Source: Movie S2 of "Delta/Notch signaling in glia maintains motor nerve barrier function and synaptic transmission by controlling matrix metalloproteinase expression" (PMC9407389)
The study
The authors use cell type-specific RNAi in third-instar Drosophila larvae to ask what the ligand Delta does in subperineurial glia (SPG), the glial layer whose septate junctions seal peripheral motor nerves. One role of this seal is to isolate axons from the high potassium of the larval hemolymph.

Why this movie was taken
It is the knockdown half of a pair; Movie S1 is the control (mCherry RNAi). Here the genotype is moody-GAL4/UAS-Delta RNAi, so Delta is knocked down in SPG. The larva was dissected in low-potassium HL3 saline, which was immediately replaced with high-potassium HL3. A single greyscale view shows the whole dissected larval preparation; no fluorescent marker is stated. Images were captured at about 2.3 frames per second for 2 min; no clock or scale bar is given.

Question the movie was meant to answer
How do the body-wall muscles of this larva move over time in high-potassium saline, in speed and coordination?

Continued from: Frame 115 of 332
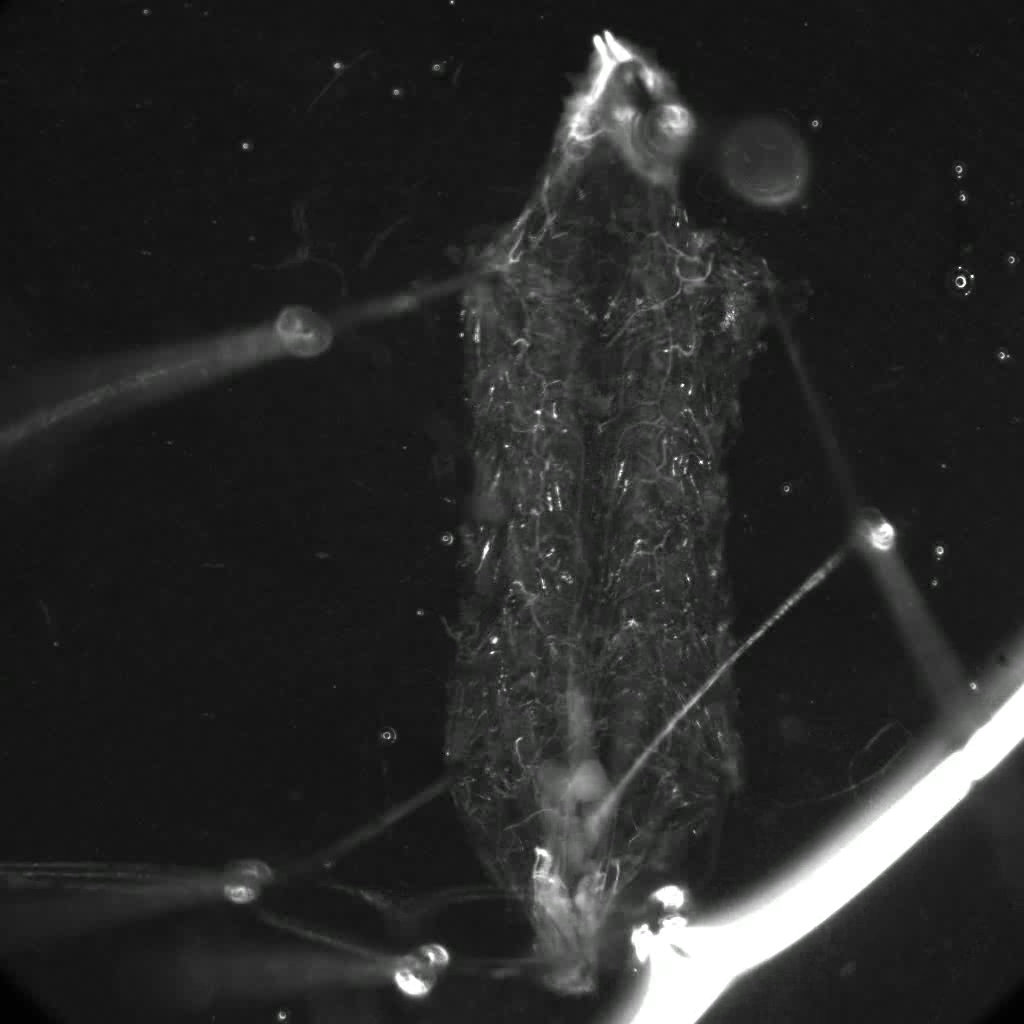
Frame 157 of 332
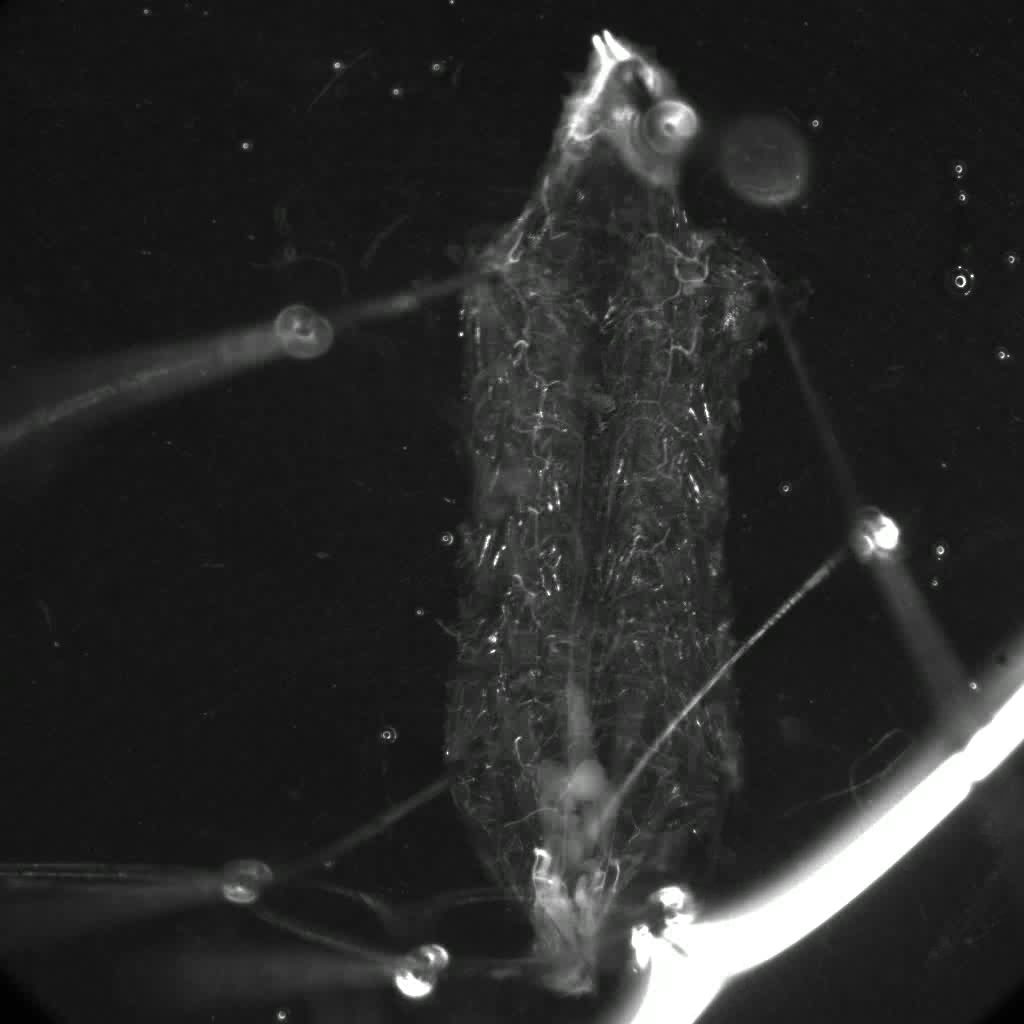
The body-wall muscles keep twitching weakly and locally, now almost 55 seconds after the likely potassium exchange, so the muscles have not fallen completely silent. In one segment of the anterior half, a compact tracheal glint spreads into streaks, gathers back towards a point and changes again, as expected if underlying fibres shorten and relax. Tracheae elsewhere also bend, including a folded branch in a posterior segment, while the brain and both body ends hold still.

Body length and width barely change, and the mid-body drifts slightly back from its headward position, so the activity does not build into a stronger contracture. No front of shortened segments appears, even from one frame to the next, so the twitches are not coordinated along the body.

Weak twitching without strong segmental shortening could mean that leaked potassium has blocked some motor axons and left others firing irregularly. Direct depolarization of terminals or muscle, or a weak cord rhythm, would look similar; the glial leak remains an inference.

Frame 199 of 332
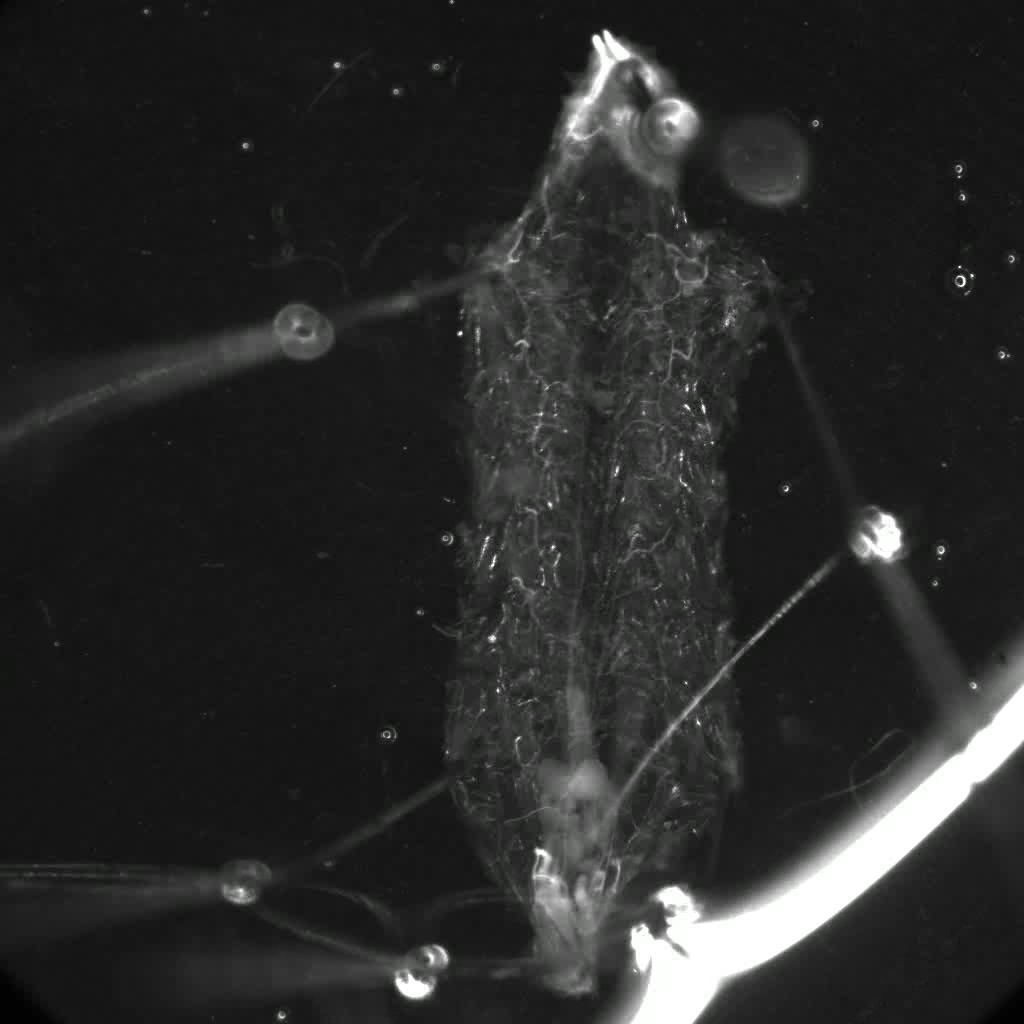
The body-wall muscles are still twitching weakly and locally about 73 seconds after the likely potassium exchange, so excitation persists without building into strong movement. In one anterior-half segment, tracheal glints alternate between two neighbouring sites, one brightening as the other fades, and repeat about every 7 seconds. That suggests adjoining fibres shortening and relaxing in turn. Middle-segment glints change on both sides of the midline too, but without following this beat. Both body ends and the margins hold position, and no front of shortening travels along the body from frame to frame.

The brain lobes stay where they were; the change around them is the image of the overlying pin shaft fading and sliding off.

The persistence argues against a purely brief excitatory burst followed by complete silence. A local beat confined to one segment is not a crawling rhythm. If Delta-depleted glia leak, axons could be unevenly depolarized, some blocked and others firing erratically. Spontaneous activity from directly depolarized nerve terminals or muscle, or a weak cord rhythm, remains possible, and the control is needed to separate these.

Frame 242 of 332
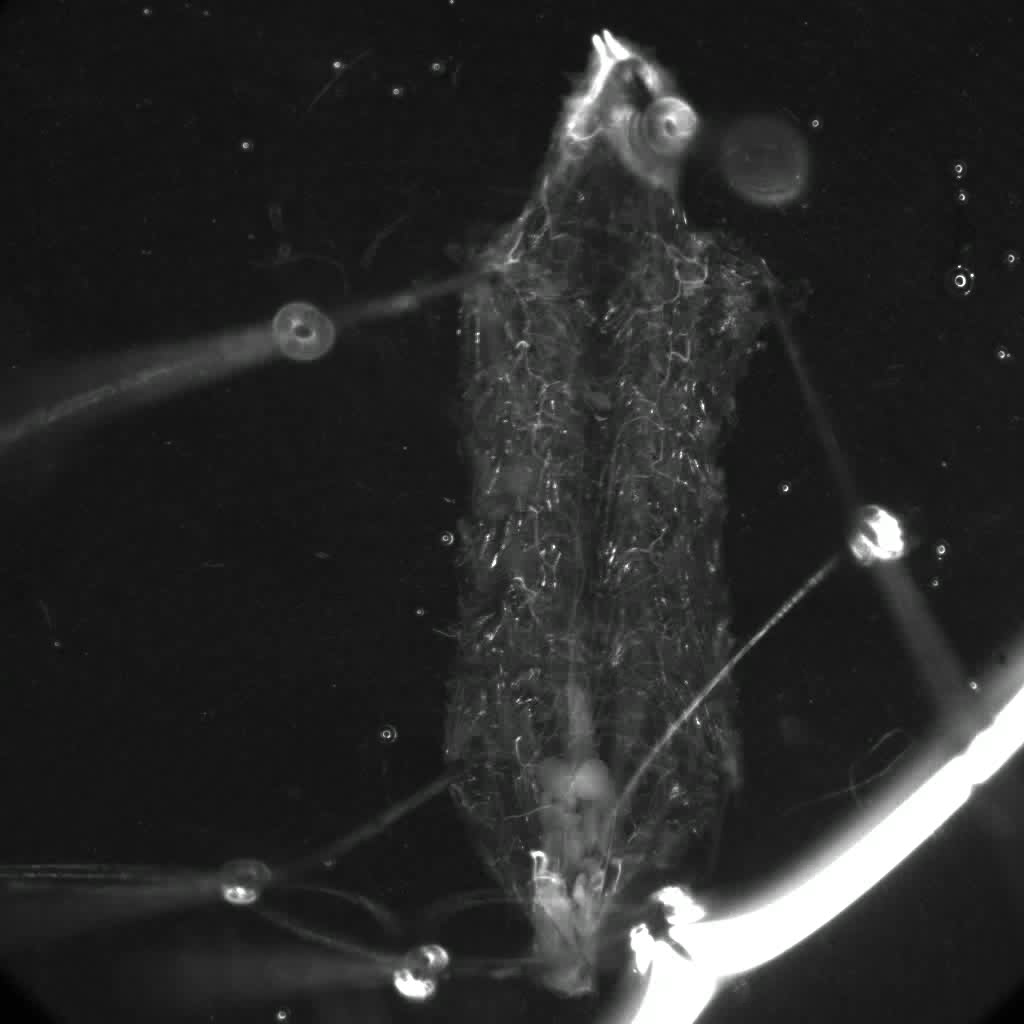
The body-wall muscles continue their weak, local twitching about 90 seconds after the likely potassium exchange, but less of it: tracheal changes across the middle segments are down to roughly half of what they were in the first minute. There is no recovery into crawling-like waves and no final collapse into silence. Beside the cord in the anterior half, a tracheal tuft gathers to a glint, fans out and changes again, while glints elsewhere along both sides of the body rearrange without any clear order from one segment to the next. Both ends and the margins stay in place, and the mid-body eases slightly back toward the tail, so shortening remains shallow and no stronger contracture develops. No travelling front appears between successive frames.

The brain lobes keep their position and appearance; only the image of the pin shaft across them fades, which says nothing about whether the cord is generating a rhythm.

A slowly ebbing, low-level state would fit axons held partly depolarized by potassium passing a Delta-depleted glial seal, with conduction failing in more of them. Slow inactivation of directly excited terminals or muscle would also fit.

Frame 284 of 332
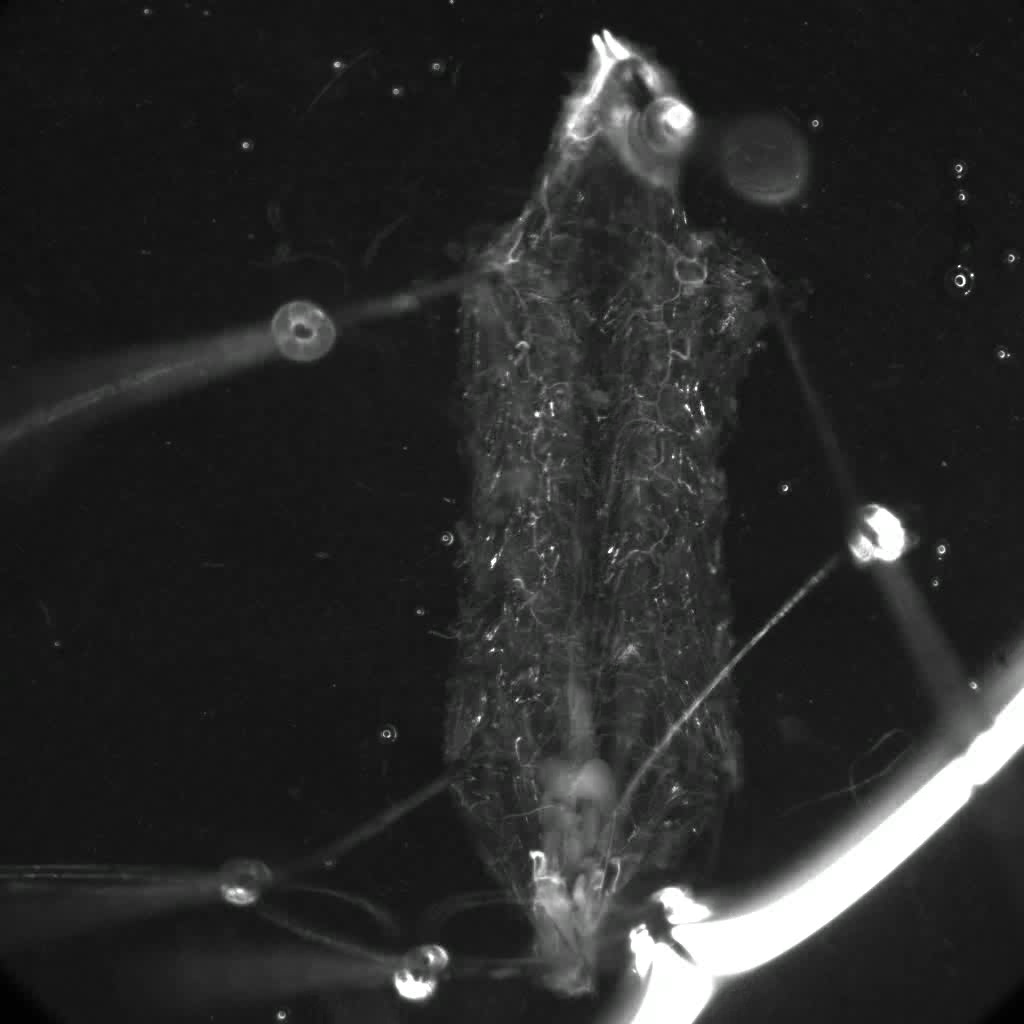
The body-wall muscles go on twitching weakly and out of step, now about 110 seconds after the likely potassium exchange. Beside the cord, the anterior-half tracheal tuft again gathers and fans out. Many mid-body glints fade or shift, without a clear sequence from segment to segment, and the overall amount of movement is lower than in the first minute. The posterior tracheal loop keeps the closed, ring-like form it had earlier, so the raised local tone it suggests has not let go. Both ends and the body margins hold still, with neither strong shortening nor any front of shortening between successive frames.

Nearly two minutes of weak movement argues against a complete, lasting loss of excitation, though the excitation is waning. Delta-depleted glia could be letting potassium block some axons while others fire unreliably, but direct depolarization of terminals or muscle could produce the same picture. Only the control can show whether coordinated waves would have survived this saline with Delta present.

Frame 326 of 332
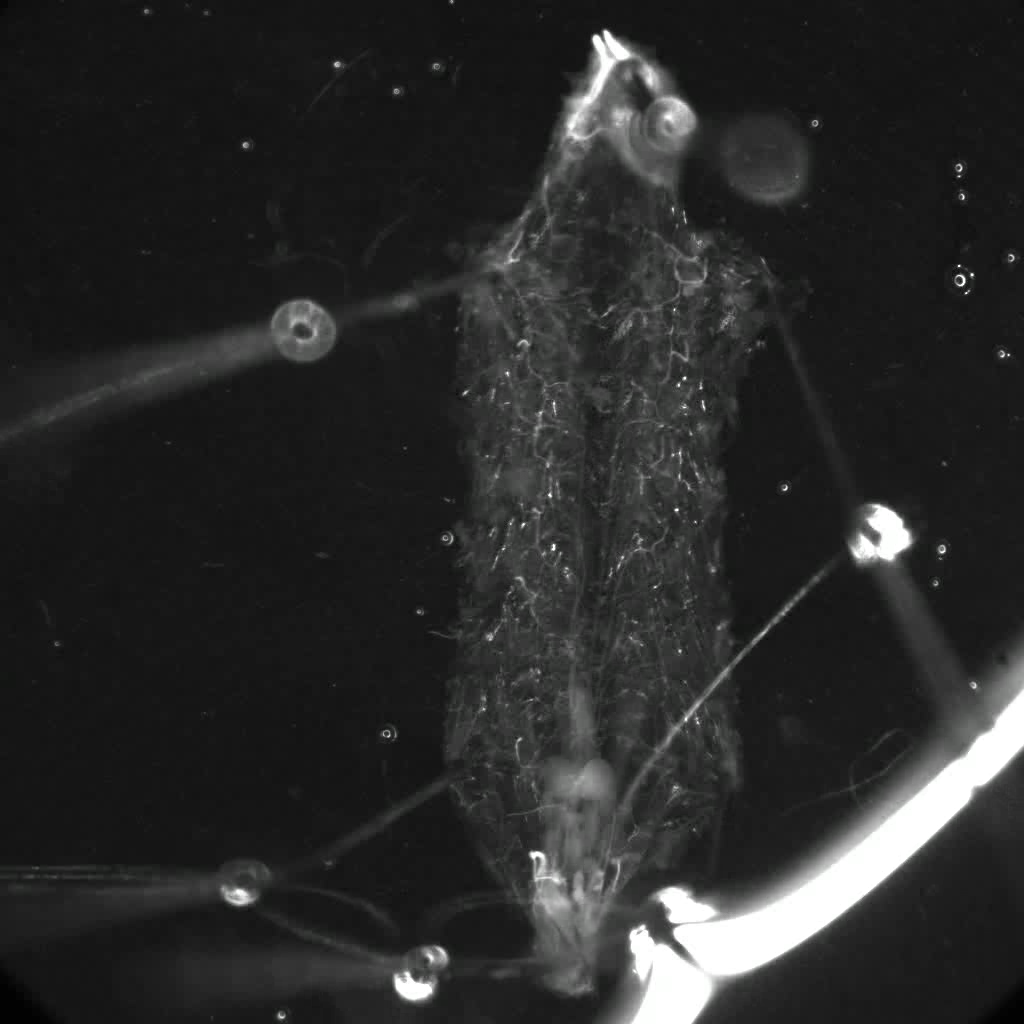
The body-wall muscles remain weakly and unevenly active about 128 seconds after the likely potassium exchange, and the larva nears the end of the recording without regaining crawling-like waves. Movement has dwindled to roughly a third to a half of its level in the first minute. The anterior-half tracheal tuft beside the cord persists through much of the interval, then fades into scattered fine branches. Middle-segment tracheae and fine streaks in the posterior segments also rearrange, with no clear segmental order. Both ends, the margins and the brain lobes hold still, so any shortening is shallow, and no travelling front appears between successive frames.

The posterior tracheal loop keeps its rounded form, so it records a small sustained shift in tone or position and not a brief twitch.

This waning end state fits motor axons left unreliable, and increasingly silent, by potassium leaking past Delta-depleted glia. It does not prove that leak, since a weak cord rhythm or run-down of direct effects on terminals and muscle could look alike; the control must decide.

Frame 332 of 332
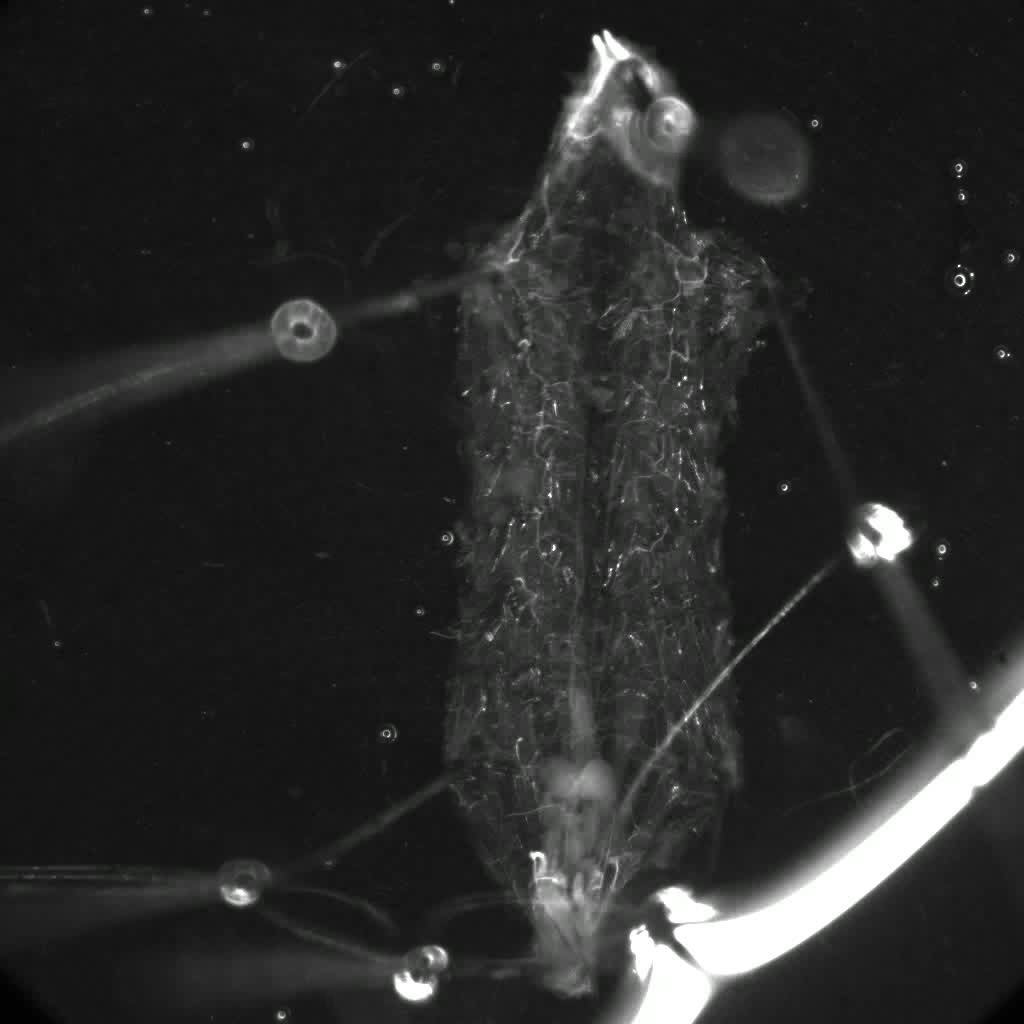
The body-wall muscles end the recording barely active, about 130 seconds after the likely potassium exchange. Over the last 2.6 seconds a few tracheal glints beside the midline in the middle segments spread and gather slightly, and most branches, the posterior loop, the body ends and the margins stay put. These are probably the last shallow, local twitches, and no front of shortening passes along the body.

The larva therefore shows low-level, uncoordinated excitation that has waned, without visible crawling waves. The early headward shift of the mid-body has partly relaxed, but the segments beside the cord remain compressed, so a little local tone outlasts the twitching.

Potassium crossing a Delta-depleted glial seal and making motor axons unreliable would explain this, but a weak cord rhythm or direct effects on terminals and muscle would too. Stronger, coordinated waves in the control would favour the glial explanation.

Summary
In the larva, rhythm generators in the ventral nerve cord drive segmental muscles through motor axons, and subperineurial glia seal those axons from outside potassium. Where the septate junctions are lost, as in neurexin IV mutants, potassium enters the nervous system and blocks neuronal activity (PMC4231875). If knocking down Delta weakens the seal, the axons should likewise depolarize, fire erratically and then fail.

The muscles were almost still for the first 11 s while saline was drawn off. Fluid swept across the fillet at about 11-13 s, probably the high-potassium exchange. About 2 s later the mid-body began to slide toward the head, by roughly 1% of body length over about 10 s, compressing the segments beside the cord while both ends stayed fixed. A posterior tracheal loop closed to nearly a ring by about 31 s. Weak local twitching rode on this tone and lasted to the end, at about 144 s, but fell to roughly a third to a half of its early level. The mid-body shift partly relaxed.

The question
After the probable exchange the muscles move weakly, locally and out of step. Frame by frame from about 26 s to the end, no stretch of body wall moved together at more than about 0.3% of body length per second, and no peristaltic wave appeared, so there is no wave speed to report. One anterior-half segment flickered about every 7 s for a while, without its neighbours following.

In the control larva (Movie S1), measured the same way, stretches of body wall exceeded that speed in about half the frames. Mid-body excursions were about four times larger, several zones of shortening shifted along the body over several seconds, and activity did not run down. The knockdown larva is thus much slower and less coordinated in this saline. This is one larva of each genotype. The knockdown larva was also the quieter one before the exchange, so the pair alone cannot show that potassium entry stopped its waves.

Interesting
1. The first response is a slow, held shortening beside the cord, not a burst of waves. Potassium may act directly on muscle and terminals, which lie beyond the end of the glial seal (PMC3362601), or through depolarized axons. I am fairly sure of the shift and unsure of the cause. Muscle voltage and calcium recording during exchange, with nerves intact or cut, would test it.

2. Weak twitching outlasts the exchange by two minutes but runs down. Progressive axon block would do this, and so would fatigue of directly excited terminals or muscle. The decline is clear; its source is unknown. Blocking sodium channels with tetrodotoxin, or glutamate receptors with an antagonist, while recording nerve and muscle would separate these.

3. The posterior tracheal loop closes within about 20 s of the exchange and stays closed, and the branch beside it keeps folding well after. Local muscle tone may have risen and held, or the flow may have displaced the branches. The shape change is clear, but a muscular cause is only likely. Repeating the exchange with low-potassium saline, with muscle calcium imaged, would test it.

